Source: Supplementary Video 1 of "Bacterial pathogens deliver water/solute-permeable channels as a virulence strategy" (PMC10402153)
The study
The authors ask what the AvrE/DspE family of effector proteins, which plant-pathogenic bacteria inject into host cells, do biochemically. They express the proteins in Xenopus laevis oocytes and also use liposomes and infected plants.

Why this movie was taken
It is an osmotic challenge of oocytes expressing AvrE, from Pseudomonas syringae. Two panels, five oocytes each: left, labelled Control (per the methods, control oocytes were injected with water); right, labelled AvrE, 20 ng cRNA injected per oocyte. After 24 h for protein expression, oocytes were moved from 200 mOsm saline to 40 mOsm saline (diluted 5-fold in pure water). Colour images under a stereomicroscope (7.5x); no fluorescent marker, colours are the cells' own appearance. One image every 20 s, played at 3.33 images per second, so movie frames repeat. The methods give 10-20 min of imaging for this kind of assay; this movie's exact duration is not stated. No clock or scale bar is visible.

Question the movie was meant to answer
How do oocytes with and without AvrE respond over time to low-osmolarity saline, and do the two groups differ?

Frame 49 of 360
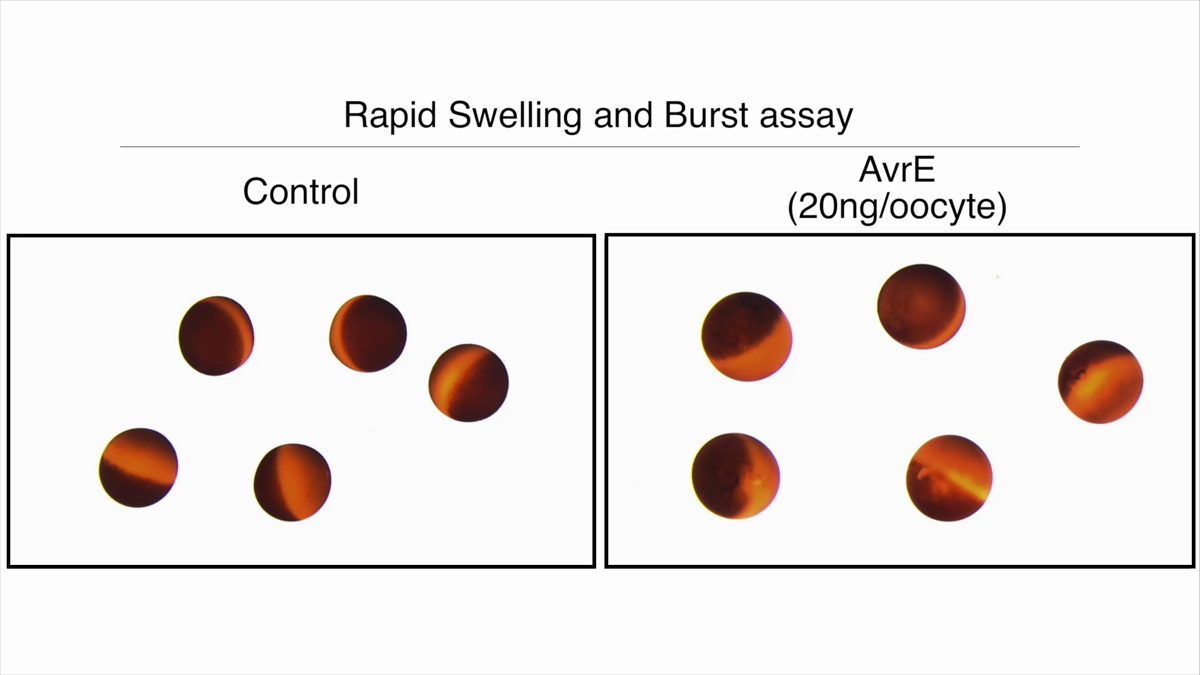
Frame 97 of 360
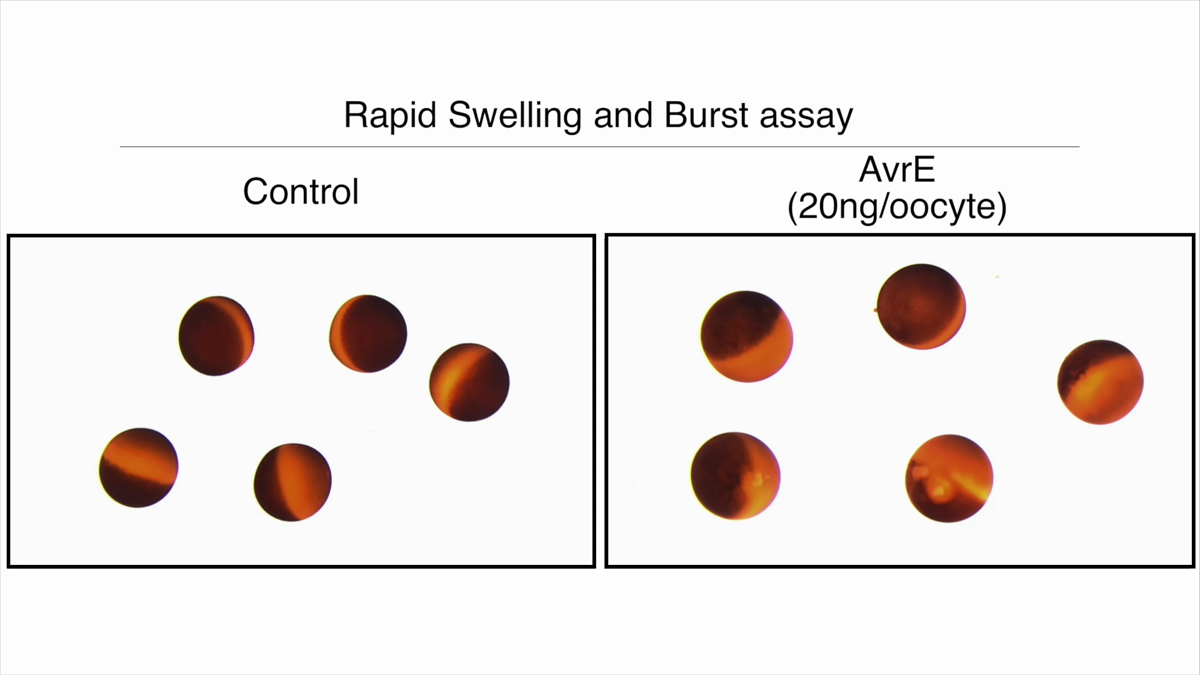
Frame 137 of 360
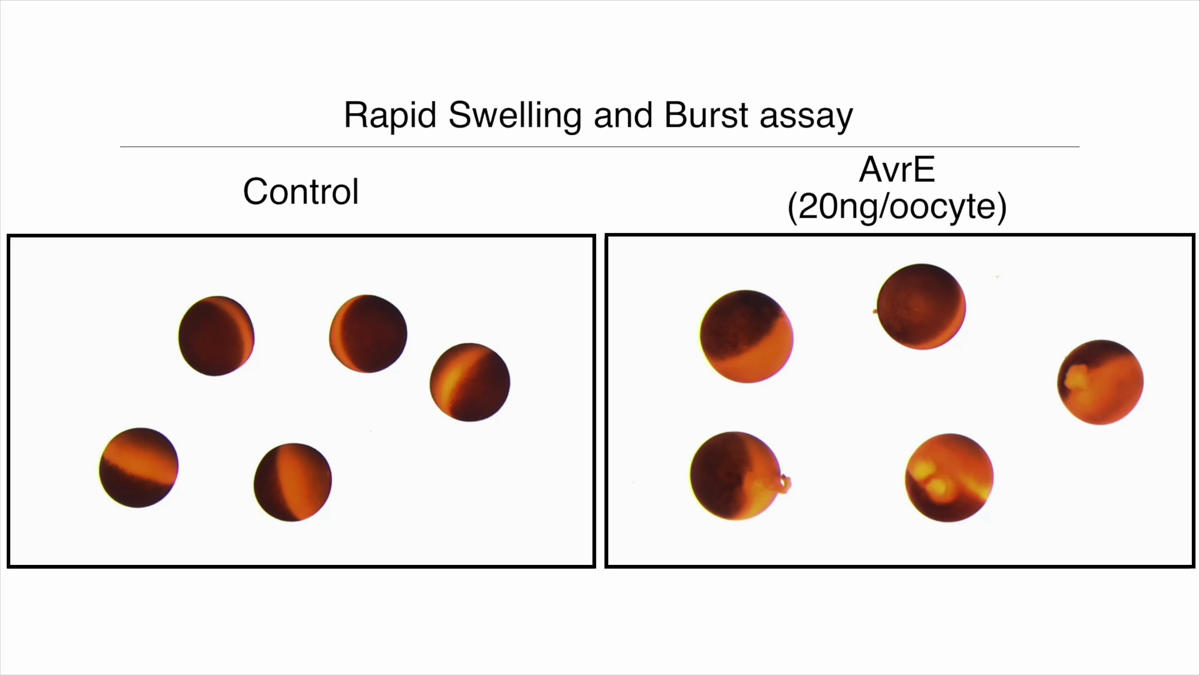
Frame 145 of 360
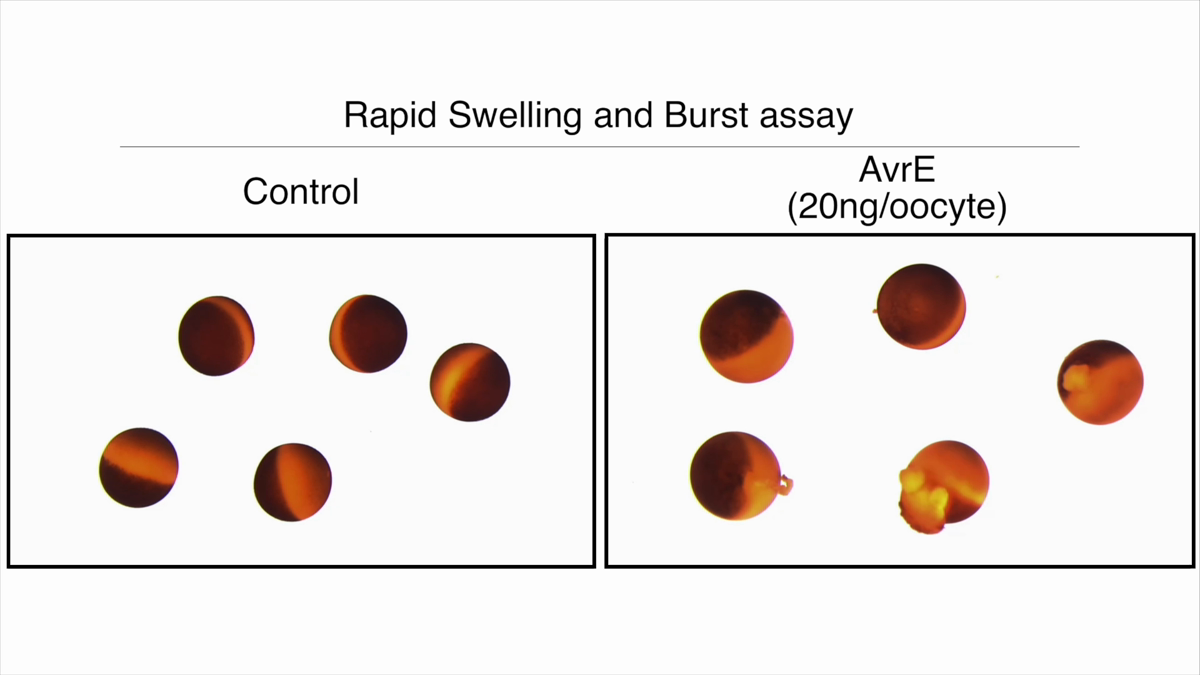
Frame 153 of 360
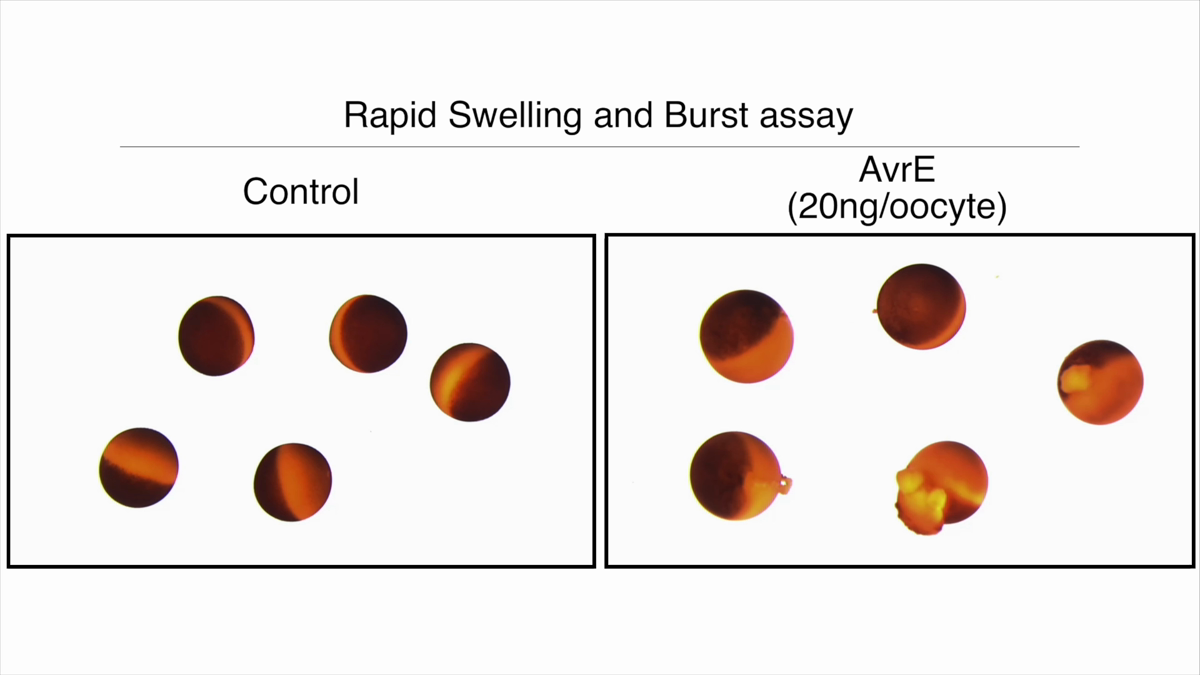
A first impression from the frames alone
One AvrE oocyte stops swelling behind a nub far too small to hold the missing volume. Seen: this cell widens early like the other AvrE cells. A tiny nub appears at about frames 61-71 and soon stops growing much. The cell then stays near 2% wider and shrinks very slightly, while the upper-left and lower-left cells go on to about 7-8%. The nub is only a few percent of the cell's width, so its visible volume is negligible beside the water the cell should have gained. Inference: water entry must have almost stopped, or clear soluble cytoplasm is escaping unseen. One possibility is that an AvrE-made permeability also lets solute out, so the osmotic drive runs down without a burst. Lower expression, a stiffer envelope or a leak on the hidden side would also fit. This cell may separate a water or solute permeability effect from simple bursting.

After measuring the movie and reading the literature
One AvrE egg cell stops swelling, then shrinks
One of five AvrE-expressing frog egg cells placed in dilute saline swelled about five times faster than controls for a minute, stopped after about six minutes and then slowly shrank with only a tiny visible protrusion; a quiet leak is the likeliest cause but was not tested.

The tests that would settle the cause (dye or ion release, AvrE level, a view of the underside) cannot be run on this movie. What follows is one cell of five, seen from above.

When frog oocytes are moved into dilute saline, water enters. Here 5 of 5 water-injected controls swell slowly and steadily, about 0.5-0.6% of their volume per minute. Five AvrE oocytes start about five to seven times faster, and 4 of 5 then rupture with large yolk extrusions. The fifth, seen mostly from its dark side, does not.

It begins at 2.6 %/min, slows within two minutes, stops at about six minutes with volume 6.6% up, then loses about 0.3 %/min. It ends at +4.4%, below every control. The change is equal along in-plane axes, and neighbours in the same images keep growing, so drift and focus are poor explanations. A nub is first clear at frame 60 and ends at about 0.04% of cell volume, too small for the missing water. The slowing began before it was visible.

Inference starts here. Low AvrE does not fit the AvrE-like start. Entry merely slowing does not fit shrinkage while controls gain. Either contents leave or the osmotic drive is lost. AvrE passes ions and a small dye, so solute loss through intact membrane is possible. But a simple solute-loss model needs 3.4 to 38 times more solute loss per unit of water permeability here than in the four neighbours, and fits this cell worst. Something peculiar to this cell is more likely. A wound leak is the simplest candidate, because the authors say cells give way mainly at the injection site.

Several measurements count against a confident leak claim. A neighbour with a nub about ten times larger kept swelling. No plume is visible. Lack of movement does not rule out a hidden extrusion, because extruding DspE cells also stay still while some intact controls drift.

The DspE movie does not repeat the finding. One of five cells stops growing early, but its visible extrusion brings its total gain to about 22%, within the 12-30% of the others. The stop with almost nothing visible is therefore 1 of 10 effector cells.

The paper plots group means to eight minutes and does not mention a plateau in any passage or figure opened. Single-cell plateaus and falls, some attributed to leaky rupture, are known in hypotonic CHO cells, and salt efflux can shrink oocytes. What is left as new is a single AvrE oocyte doing this, probably ordinary leakage; cell size alone may then understate water entry.

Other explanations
1. AvrE-mediated solute loss through intact membrane (about 15%).
For: AvrE passes ions and fluorescein; rise, peak and fall is the expected shape.
Against: 0 of 4 other AvrE cells do it before rupture; the fitted ratio would have to be 3.4 to 38 times that of its neighbours, and the model fits this cell worst (rms 0.21% against 0.03-0.11%). Needs an unusual cell.

2. Large yolk leak on the hidden underside (about 18%).
For: the underside is not imaged, and the DspE cell shows that an extrusion of about 16% can accompany a flat body volume.
Against: little. Interior texture moved under 0.05 px and the centre 0.11 px, but this test does not discriminate: DspE cells with side extrusions moved 1.1 px or less and intact controls moved up to 4.4 px.

3. Stiff envelope holding pressure (about 8%). Could stop inflow; 4 of 4 other AvrE cells stretched further or ruptured, and pressure alone predicts no steady shrinkage.

4. Low AvrE alone (about 1%). The starting rate was 2.6 %/min against about 0.5 in controls. AvrE level in this cell is unknown.

5. Native regulatory volume decrease (about 2%). A review argues defolliculated oocytes lack the channel; 0 of 10 controls shrink.

6. Drift, focus or out-of-plane shape change (about 1%). Other cells in the same images keep growing and the in-plane change is isotropic; flattening or height change cannot be measured.

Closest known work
Nearest: PMC7750460 (opened, passages). Single CHO cells in hypotonic media include types that rise to a plateau (B), rise to a critical volume then fall (C), or rise to a lower maximum then fall (D); B and C are attributed to leak through ruptures, D to regulatory volume decrease. Same: cell-to-cell variety, with stop or fall. Differs: small mammalian cells, no AvrE, confocal volumes, dye-leak tests. Left as new: only that one AvrE oocyte does this; the mechanism is untested.

PMC10730689 (opened, passages): AQP1 oocytes with light-opened K+ and Cl- channels shrink, and AQP1 oocytes rupture in water. Same: salt loss plus water permeability shrinks an oocyte. Differs: engineered channels, shrinkage in isotonic bath.

PMC10511319 (opened, passages): published version of the source, no plateau cell described.

PMC5877580 (opened, passages): argues oocytes lack native volume-regulated anion channels; expressed LRRC8 reduces AQP1 oocyte swelling.

PMC5936062 and PMC7339978 (opened, passages): aquaporin oocyte swelling assays; no plateau or leak in the passages.

PMC4197780 (not opened, abstract only): vesicles relieve pressure by swell-burst solute leakage.

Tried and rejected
View crops that cut off the cell top, redone in a check. A width check that included the nub axis, corrected in a check. Circle fits after rupture of the lower-middle and right-hand AvrE cells are invalid; their apparent 16-28 px shifts were dropped as evidence, since before rupture no AvrE cell moved more than 0.91 px and controls moved up to 4.4 px. Saturating-curve fits were undetermined for two cells. The solute-loss model returns slightly negative loss for controls, so its constants are comparative only. Nub size as a leak marker failed. Bath plume: nothing before late speckle. Extrusion volumes are ellipsoid guesses from one view.

